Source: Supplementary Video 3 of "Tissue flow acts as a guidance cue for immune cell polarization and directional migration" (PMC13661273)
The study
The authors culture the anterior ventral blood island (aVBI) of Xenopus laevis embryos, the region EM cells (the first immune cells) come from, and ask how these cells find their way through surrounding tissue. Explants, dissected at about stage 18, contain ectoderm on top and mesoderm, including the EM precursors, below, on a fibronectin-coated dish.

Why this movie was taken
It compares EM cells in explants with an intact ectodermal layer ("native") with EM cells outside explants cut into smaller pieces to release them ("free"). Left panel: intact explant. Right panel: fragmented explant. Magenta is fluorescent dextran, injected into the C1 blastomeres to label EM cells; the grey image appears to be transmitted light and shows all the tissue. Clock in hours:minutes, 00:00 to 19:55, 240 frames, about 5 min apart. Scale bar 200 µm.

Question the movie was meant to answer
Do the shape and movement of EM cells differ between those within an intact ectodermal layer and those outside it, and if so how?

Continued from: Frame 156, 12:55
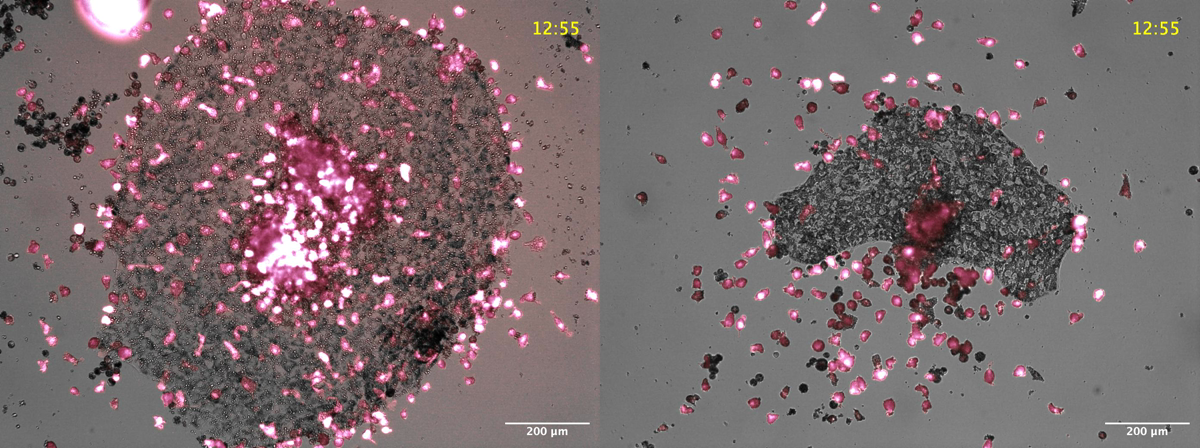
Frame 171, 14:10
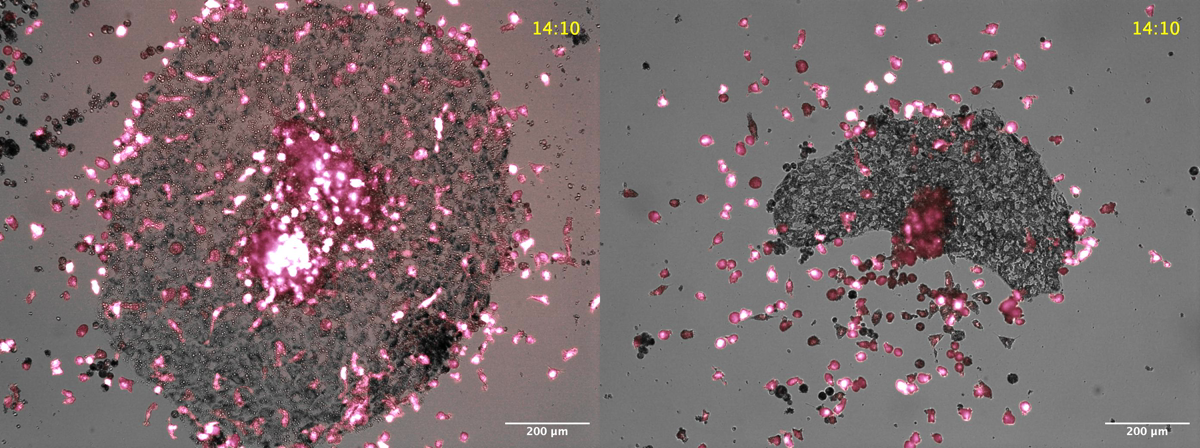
The intact explant now provides its own comparison: labelled cells under or among the sheet become long and thin, while most just outside stay blunt, angular or round. Within the sheet, curved and straight streaks of about 70–110 µm appear and shorten within 10–15 minutes. One bright cell, probably the one that left the core, travels at about 5–6 µm/min until about 13:20, then slows and stretches to roughly 90 µm by 13:30 and 110 µm by 13:40. It shortens to about 60 µm by 13:55 and lengthens again by 14:10 with little net movement, so it has switched from travelling to probing. The sheet widens slowly, to about 1,000 µm, and more cells collect along its lateral margins and outside them, so leakage continues. Some of the outside cells, especially near the rim, have thin tails, and one becomes branched, so shape is not set by location alone.

The fragment's sheet becomes a crescent as its lower edge retracts and one corner blunts, probably through contraction and lost adhesion. Its core loses most of its lower trail and becomes compact, while the mixed groups below loosen further and free EM cells space out more evenly.

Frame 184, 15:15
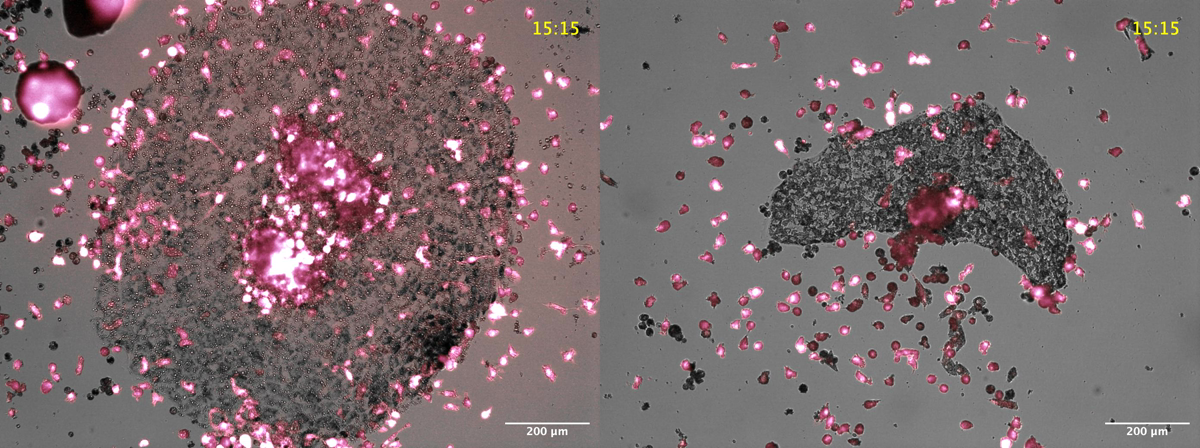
EM cells probably now move back under the intact sheet as well as out of it. Labelled cells crowded at one lateral rim at 14:10 loosen, and by 15:05–15:15 a loose patch of a dozen or so lies up to about 80 µm inside that margin, while the rim barely moves. Their dim, speckled look fits cells lying beneath yolky ectoderm. Retention may therefore partly reflect exchange across the edge, though individual crossings are hard to trace. Nearby, one inside cell bends, then by 14:55 holds a round body on a straight process of about 115 µm; the body stays put as the process shortens to roughly 70 µm, probably by retraction. Just outside, a three-pointed cell becomes blunt again, so branching is not exclusive to the sheet.

The fragment's core loses its compactness from 14:30, spilling a new lobe into the deepening notch, while mixed cells below link into a chain about 200 µm long. Most free cells remain blunt and scattered, and the lateral cluster disperses further.

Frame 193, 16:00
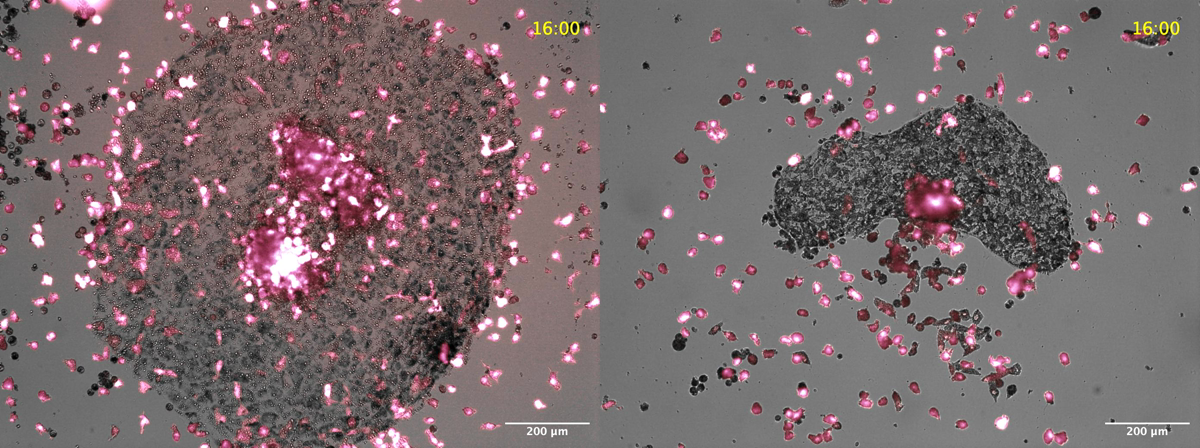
The clearest behaviour now is extension by EM-type cells inside the intact sheet, with their bodies nearly in place. Apparently the same cell that was shortening its process at 15:15 shows a curved one toward the lateral rim, with body and process spanning about 160 µm by 15:20 and 180 µm by 15:25–15:30. The far part is fainter by 15:40, then carries its own bright swelling at 15:45–15:50, and by 15:55 a separate labelled cell sits there while the first body keeps only a short process. Two cells probably shared one narrow track, so a single process need not have been this long. The first body shifts only about 40 µm, which still fits probing among neighbours. Near the opposite rim, apparently the bright cell that has held its place since about 13:20 bends into a hook by 15:30, is shorter by 15:45 and forks by 16:00. The labelled patch beneath the margin disperses mostly along the rim rather than deeper, so inward entry remains tentative.

Outside the fragment, free cells stay mostly blunt. Its core rounds up as the lobe below breaks into single cells; the chain loosens, and one sheet corner retracts, making the notch shallower.

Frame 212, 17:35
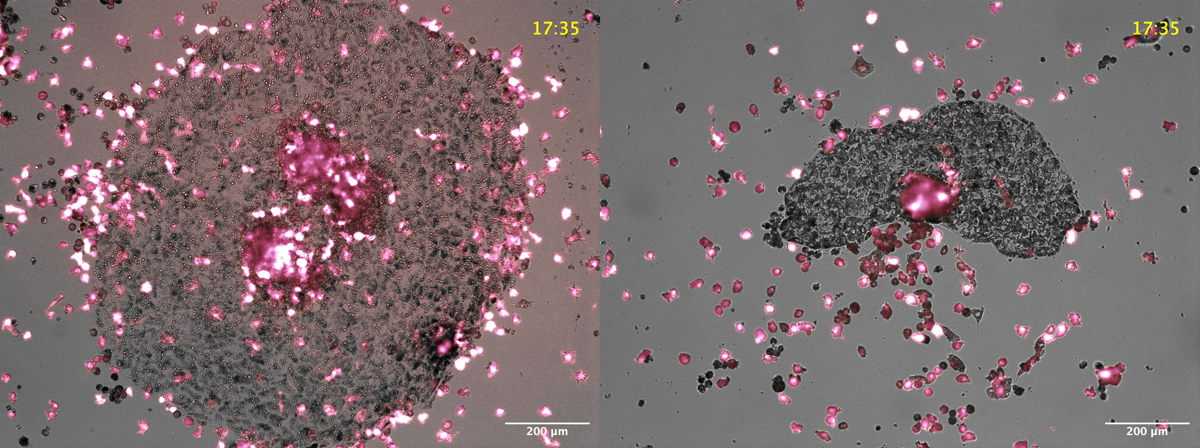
EM cells now cross the edge of the intact sheet, and one crossing can be followed. The bright cell near one lateral rim spreads to about 100 µm by 16:30 and pushes an arm through the rim at 16:35. From 16:40 it is a dumbbell, one swelling under the sheet and one outside joined by a narrow waist, and the inner part shrinks and closes on the outer one by 17:35. It is probably one cell squeezing out through a tight gap, though two touching cells could look similar. Elsewhere, dim, speckled labelled cells beneath the opposite rim become fewer between 16:15 and 16:50 as a bright cluster forms just outside; it holds until about 17:20 and then loosens, with speckled cells again beside it under the rim. Return movement would fit, but I cannot trace a cell going in.

Farther inside, labelled cells keep forming tailed streaks of about 70–80 µm and shortening again, which supports probing between neighbours, since the sheet widens only slowly, to roughly 1,020 µm. The intact core thins into two separate lobes.

Outside the fragment, free cells stay mostly blunt. Its core stays compact but sends a short string of labelled cells from its upper flank into the sheet from about 16:50, and others crowd the notch below. The notch flattens, probably through edge contraction, while an upper flank stays concave.

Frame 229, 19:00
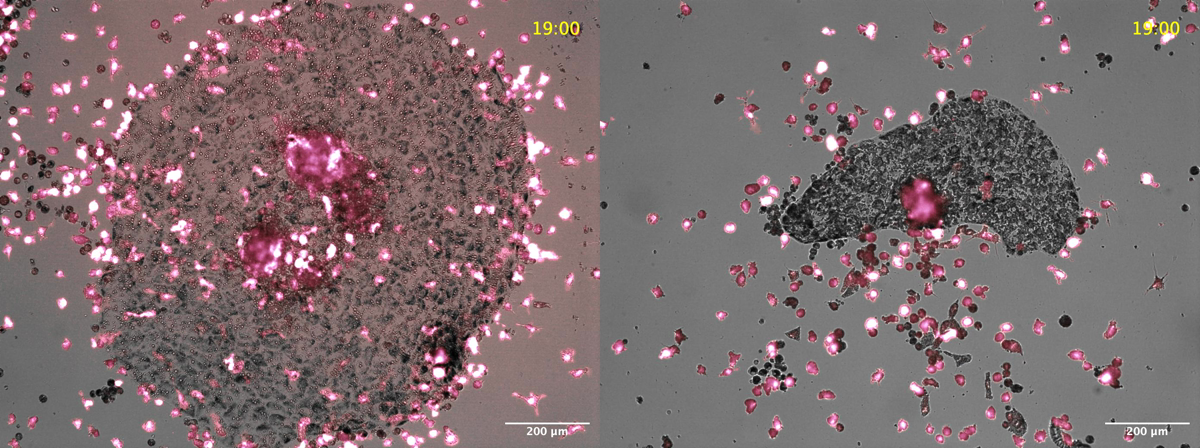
The crossing EM cell completes its exit from the intact sheet: between 17:40 and 17:50 its inner part joins the outer, and the whole bright body then sits just outside the rim. Inside it was branched and about 100 µm long; outside it is compact, about 45 µm, and it stays against the rim until 19:00. One cell changing this way supports an effect of place on shape better than comparing different cells, and its staying put suggests that the edge holds it.

At the opposite margin, the outside cluster loosens from 17:50, by 18:20 labelled cells form a line along the rim with few beneath it, and speckled cells reappear under the margin by 18:45–19:00. With the rim nearly still, this fits movement in both directions, though no inward crossing is traceable and a drifting mass at 17:50 adds some uncertainty. Farther inside, one labelled cell stays about 90–105 µm long until 18:05, becomes branched by 18:20 and ends compact at nearly the same place, if it is one cell, which suggests probing rather than travel. Meanwhile the lower core breaks up, leaving bright single cells beside it.

Outside the fragment, free cells remain mostly blunt and scattered, apart from a few tapered ones. The core loosens briefly around 18:05–18:30, then looks smaller and compact. The concave upper flank of the sheet straightens, probably through contraction, as labelled cells gather beside it.

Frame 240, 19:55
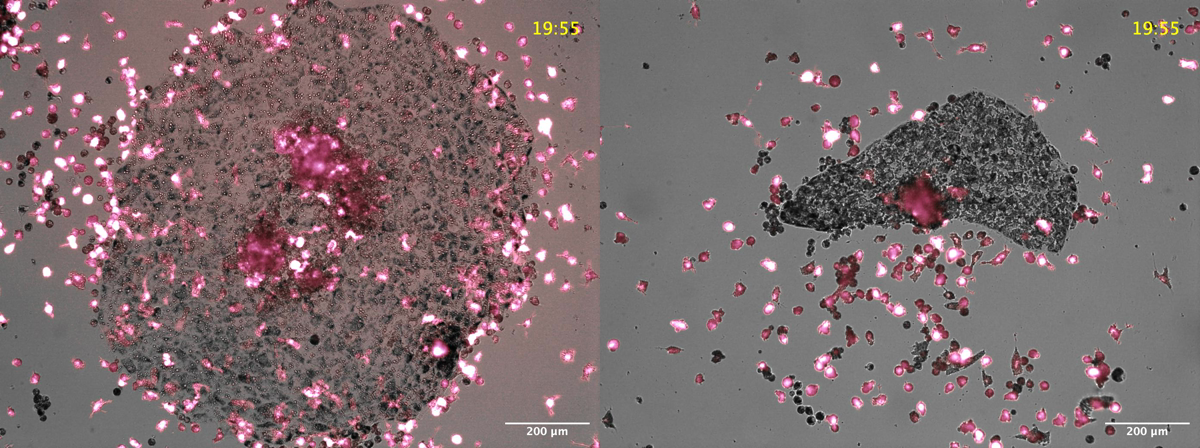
EM cells are still migrating after 20 hours, and their shape still depends strongly, though not wholly, on whether they lie within the sheet. Beneath one lateral margin of the intact explant, several labelled cells become narrow or forked streaks of about 60–80 µm by 19:20; most there look shorter by 19:55, when bright cells again line the rim. Beneath the opposite margin, speckled cells accumulate from about 19:30 while the bright row outside thins. The sheet, now about 1,040 µm across, moves too little in this interval to explain either change, so both fit continued crossing and probing between neighbours. Yet one cell outside extends several thin processes at 19:10–19:20, so confinement favours elongation but is not required for protrusion.

In the fragment, the compact core sends labelled streaks into the sheet from about 19:30 and becomes broader and lobed by 19:55, probably as cohesion gives way again. Below it, a mixed clump forms by 19:20 and persists, while most free cells remain blunt and scattered. Whether confinement, adhesion or ectodermal signals cause the contrast remains unresolved.

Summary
The aVBI explant combines a cohesive sheet, probably ectoderm, that spreads on fibronectin with EM precursors that leave a mesodermal core as single cells. The intact sheet widened from about 550 µm at 00:00 to 900 µm by 08:25, paused near 900–930 µm until about 11:00, then crept to about 1,040 µm by 19:55. Labelled cells separated beneath or among its cells, and from 02:30 at least one moved independently. They kept changing shape when the sheet had paused or was widening very slowly, so it was not simply stretching them. Cells began leaving the fragment around 05:20 and surrounded it by 08:25. Its core repeatedly compacted and loosened, probably as cohesion changed, while its sheet arched into a crescent between 11:50 and 14:10, probably through contraction and lost adhesion. From about 09:15 labelled cells also collected outside the intact sheet, and their number levelled off from about 16:00, so its early retention proved leaky. By 19:55 the intact core had shrunk to two remnants and cells were still moving in both explants. Because dextran marks all C1 descendants, individual EM identity remains probable rather than proven.

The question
Yes for shape, in these two explants; not clearly for speed. From 10:00 onward, labelled outlines within the intact sheet were typically 1.7 times as long as wide, against 1.4 for cells outside either explant. About 17% inside were more than 2.5 times as long as wide, against about 5% outside, and the gap held throughout. Touching cells affect the percentages, but stricter outlines kept the direction. The few labelled cells within the fragment's own sheet were also elongated, so the contrast follows being in tissue rather than which explant. Inside cells changed elongation faster, and one cell that left the intact sheet went from about 100 µm and branched to compact. The contrast is not absolute, since free cells can reach 110–120 µm or fork. Followed cells mostly crawled at about 2–6 µm/min in both settings, with no firm speed difference; inside cells alternated travel with extending in place, while free cells scattered and often reversed. Five-minute intervals, crowding and one explant per condition prevent a firm test of directionality or cause. In zebrafish, macrophages also pass between round and elongated shapes within 30 minutes, at about 2 µm/min (PMC8115330).

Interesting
EM cells accumulate along the intact sheet's rim and exchange with it (15:15–19:55). One exit is followed through a dumbbell stage lasting about an hour (16:35–17:50), after which the cell stays at the edge; re-entry is only inferred. The edge may offer adhesion or a local cue. Confidence is high for accumulation, moderate for that exit, low for return. Tracking sparsely labelled cells by confocal imaging, with the ectoderm marked separately, would test it.

Some inside cells extend and shorten while their bodies barely move (13:20–16:00, 17:50–19:00). They may be testing gaps before committing to a path. Yet one free cell did much the same (10:55–11:35), so tissue may promote probing rather than create it. Confidence is moderate, because two cells sharing a track can mimic one long process, as at 15:45–15:55. Membrane and actin reporters imaged every 30 seconds, in artificial channels as well as tissue, would separate confinement from ectodermal signals.

The fragment's sheet loses most of its scattered labelled cells: detections fall from about 14 per frame at 10:00–13:15 to about three after 16:40, while the intact sheet keeps roughly three-quarters of its own. A small sheet may simply put cells closer to an exit, or cutting may weaken retention. Confidence is high for the pattern in these two explants, low for the cause. Replicates with graded sheet sizes, and wounded sheets of equal size, would distinguish these.

